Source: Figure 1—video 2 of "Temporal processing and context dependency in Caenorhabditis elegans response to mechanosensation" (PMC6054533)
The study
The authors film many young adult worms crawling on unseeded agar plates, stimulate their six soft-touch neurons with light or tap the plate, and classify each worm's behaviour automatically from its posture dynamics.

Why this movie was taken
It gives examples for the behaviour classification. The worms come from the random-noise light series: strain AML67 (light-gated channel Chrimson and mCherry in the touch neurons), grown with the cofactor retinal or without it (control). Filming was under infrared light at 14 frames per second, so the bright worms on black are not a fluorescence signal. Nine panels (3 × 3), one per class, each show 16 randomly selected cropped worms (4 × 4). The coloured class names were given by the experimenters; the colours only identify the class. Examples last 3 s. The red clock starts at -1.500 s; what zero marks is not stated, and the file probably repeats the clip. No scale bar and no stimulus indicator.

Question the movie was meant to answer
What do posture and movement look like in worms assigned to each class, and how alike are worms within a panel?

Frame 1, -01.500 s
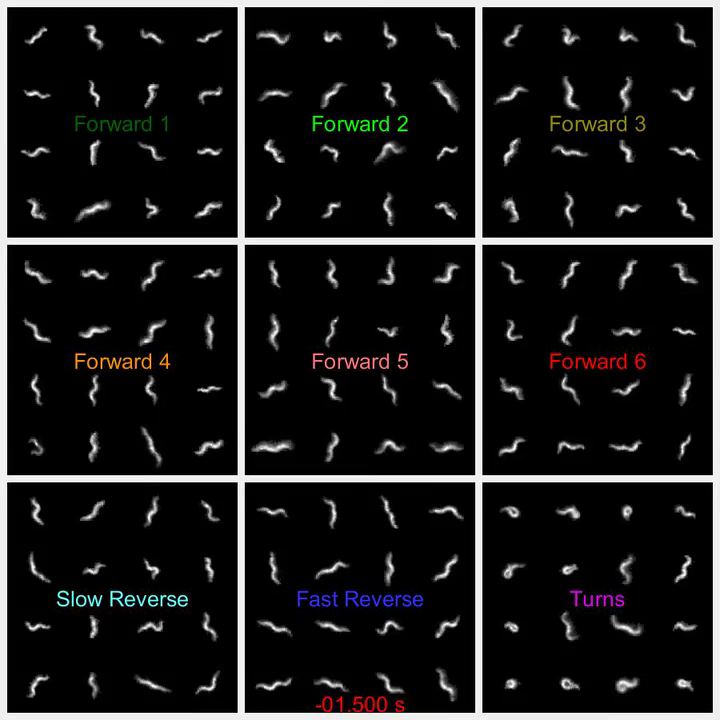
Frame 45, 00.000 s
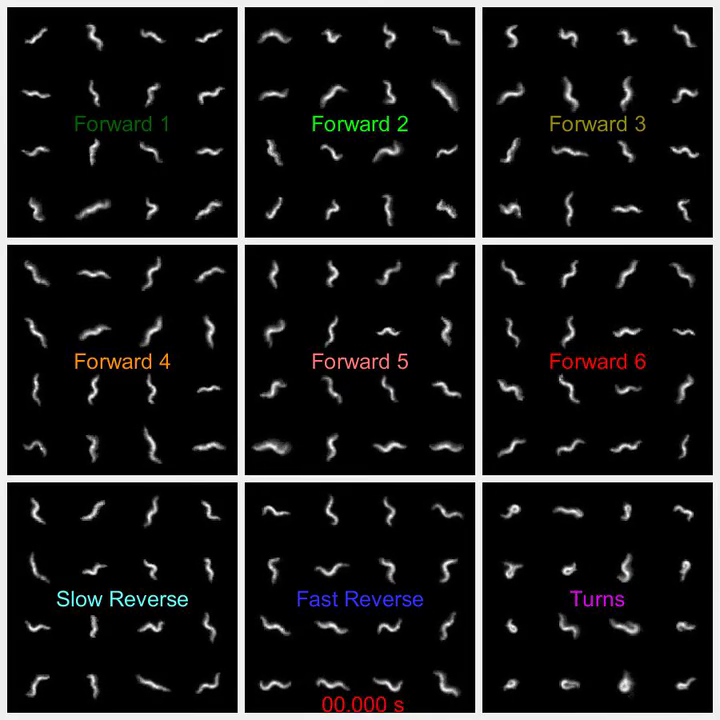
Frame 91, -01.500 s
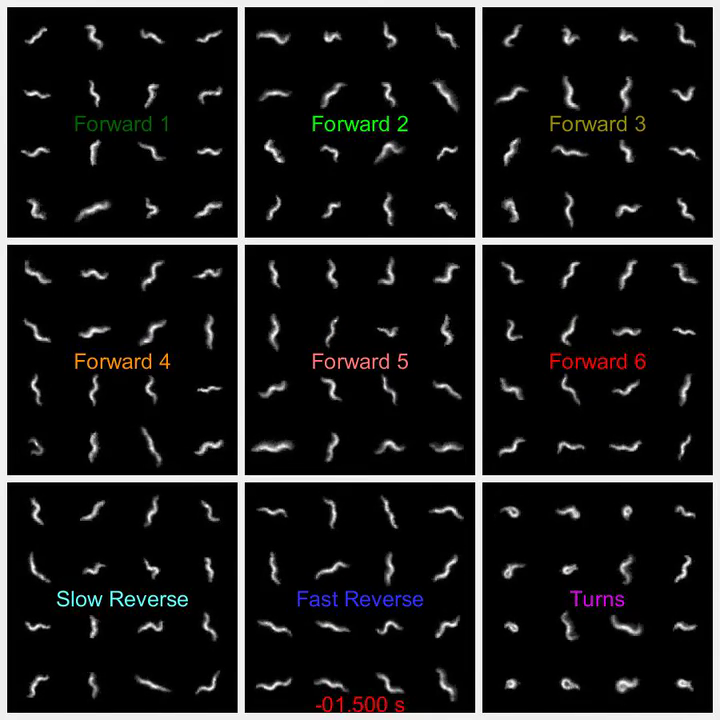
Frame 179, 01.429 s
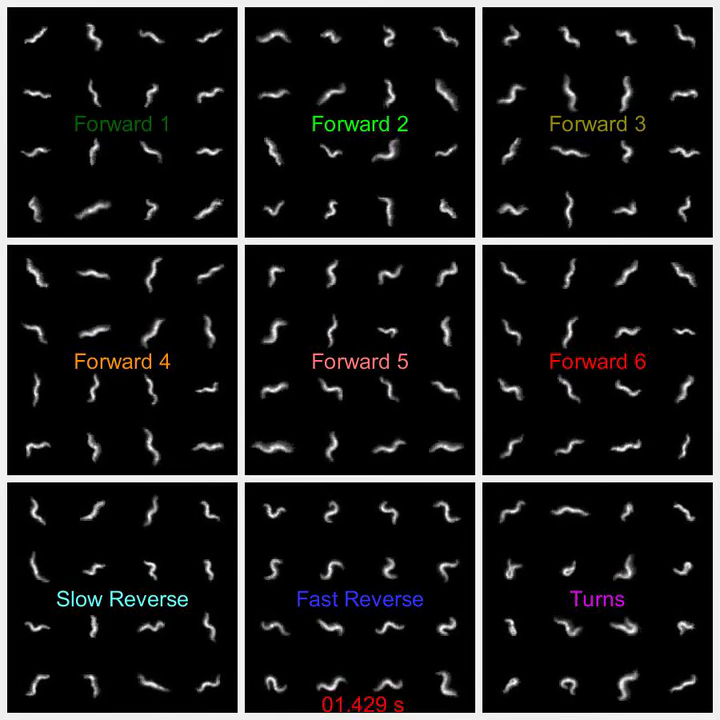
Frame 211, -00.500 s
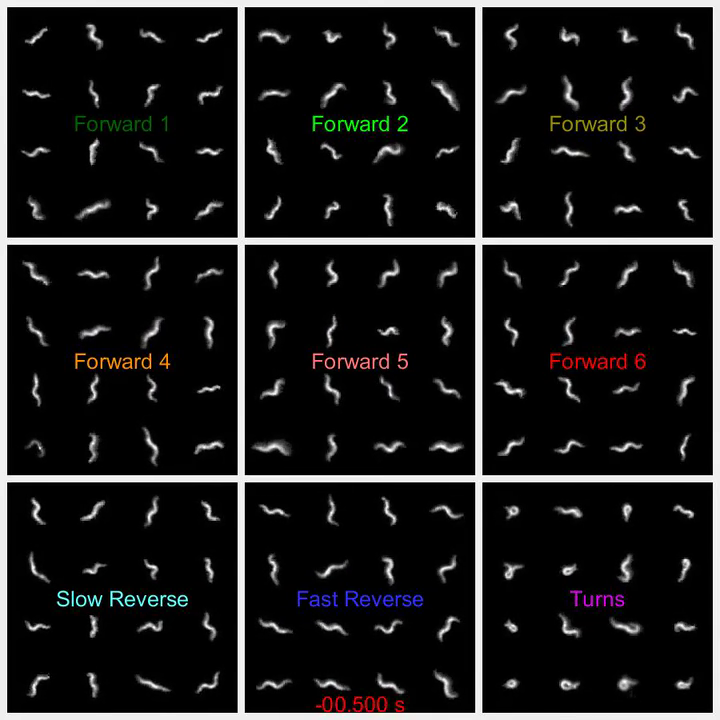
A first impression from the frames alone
The reverse wave starts fast while the body is still shallow, and depth builds later. Frames: bends nearly stand still at the clip start, travel within about half a second while bodies are almost straight, and become S shapes or hooks only after about zero. My notes put the early tempo at 0.6-0.7 Hz (about 1 Hz in the quickest) and the late tempo near 0.6 Hz, while depth roughly doubles. Inference: tempo and depth could be controlled separately, with AVA drive to A-type motor neurons setting rhythm first and muscle force or proprioceptive gain rising over the next cycle. Alternatives are a mechanical delay, because a shallow wave must be built up against agar drag, or selection of transitions by the classifier.

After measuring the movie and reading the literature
Backing worms deepen their bends tail first
In 16 filmed worms that suddenly backed up, the body wave reached full speed within about half a second while the body was still nearly straight, and its depth then grew over two seconds, first at the tail and later at the head.

A crawling worm that is startled can throw its body wave into reverse. The first reader saw that in the Fast Reverse panel the wave seems to run quickly before it is deep. It does.

I traced the midlines of all 16 worms and of seven other panels. Within about half a second of onset the wave travels at 0.43 body lengths per second and then stays near that speed. Depth takes another two seconds: curvature rises by about 60% and body-angle depth doubles, in 15 of 16 worms. No other panel shows this. Tempo falls slightly later as the wave lengthens, so speed is the steadier quantity.

Where is the depth added? Successive bends are deeper in 16 of 16 worms, against 7 to 12 of 16 in forward panels. My first argument, that bends hardly grow while they travel, proved weaker than I had reported. Forward panels share that pattern, a body-wide gain with strong decay along the body imitates it, and the first new bends do grow in place (10 of 13). The head's one-second lag is not diagnostic either. I therefore ran a direct test. A gain acting equally along the body must raise tail and head in the same proportion at the same time. Instead the tail gains more in the first part of the rise in 15 of 16 worms and the head gains more in the last part in 15 of 16; the forward panels show 5-9 and 7-11 of 16.

Video 3, one worm with its head marked, repeats the fast start and later deepening in both sustained reversals, though its bends are not strictly ordered and several grow in place. There the map already reads Fast Reverse in the shallow phase. Video 1 has no clear reversal to test.

So the first reader's separation of speed and depth is seen, in one panel and one further worm. The proposed uniform gain as sole cause is contradicted; its neural causes are untested. I infer that the worm first slides back through shallow bends left by forward crawling, and that the tail, now leading, then bends more strongly, with the body following, perhaps merely because agar prevents slip. Tail motor neurons are known oscillators, but approach to a turn, or selection of strong bouts, may contribute.

The source figures that I opened show class speeds, rates and kernels, not this. I found no open paper reporting it. The decisive test is onset-aligned reversals in the raw recordings, split by light, retinal control and whether a turn follows.

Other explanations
1. Uniform body-wide rise in muscle force or proprioceptive gain, with or without decay: against it, tail-first gain 15/16; for it, first new bends grow in place 10/13 and some bends in video 3 do. As sole cause 0.12; as a contribution 0.4.
2. Mechanical build-up against agar drag: predicts in-place growth levelling at forward depth; late bends reach 7.7 against 4.4-6.2 in forward panels. It could explain the 10/13. As main cause 0.05.
3. Retracing the own track: for, the bends already present keep their depth (-0.04 per s, p=0.2); cannot explain the later bends, deeper than the medians of forward bends. Likely for the first cycle only.
4. No-slip following of the leading tail: explains why depth passes headward without neural copying; not separable here, and compatible with the best explanation.
5. Preparation for the following turn: not excluded (0.25 as part). Against: both sides deepen (28/29). Whether a turn followed each clip cannot be seen.
6. Selection by the classifier: may enlarge the effect, 0.15. Against: in video 3 the map already reads Fast Reverse in the shallow phase (frames 661, 981). That is one worm, so selection in video 2 is not ruled out.
7. Blur or midline error: two thresholds, body angle and end-to-end length (0.95 to 0.76) agree; a trim of roughly a tenth at short wavelength is my estimate, not measured. 0.03.

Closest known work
Nearest: PMC5780044 (opened, passages). Same: backward waves run tail to head, A-type motor neurons are distributed oscillators, the tail neuron DA9 is the most active, AVA potentiates them. It also cites earlier work that flexion decays toward the tail in both directions, which our late, deep tails do not match. Left as new: the order of events after onset, speed first, then depth rising at the tail before the head.
PMC5030097 (opened, passages): posture modes through the heat escape (pause, reversal, omega turn); reversal as phase reversal with a mode-3 bias; no depth course bend by bend in what I read.
PMC3614513 (opened, passages): tyramine times reversal and one-sided deep turn; longer reversals end in omega turns.
PMC7986531 (opened, passages): amplitude and frequency averaged over 5 s, which would hide this.
Not opened: PMC3391229, PMC6173582, PMC12520774.

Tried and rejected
First midline fit caught panel borders, fixed in a check. Automatic class colour in video 3 was confused by labels; read by eye. Withdrawn as evidence after the checks: 'between exceeds within' as a specific sign (forward panels 12-14/16), the 0.97 s head lag (not diagnostic), and the claim that the first synthetic control separated the models (gain with strong decay mimics it). The regression of depth on birth time and distance (0.24 per s, -0.01 per body length) has the same weakness. Replaced by the tail-versus-head timing test. Ten literature searches gave no direct match; only open papers were reachable, so earlier reports may exist.

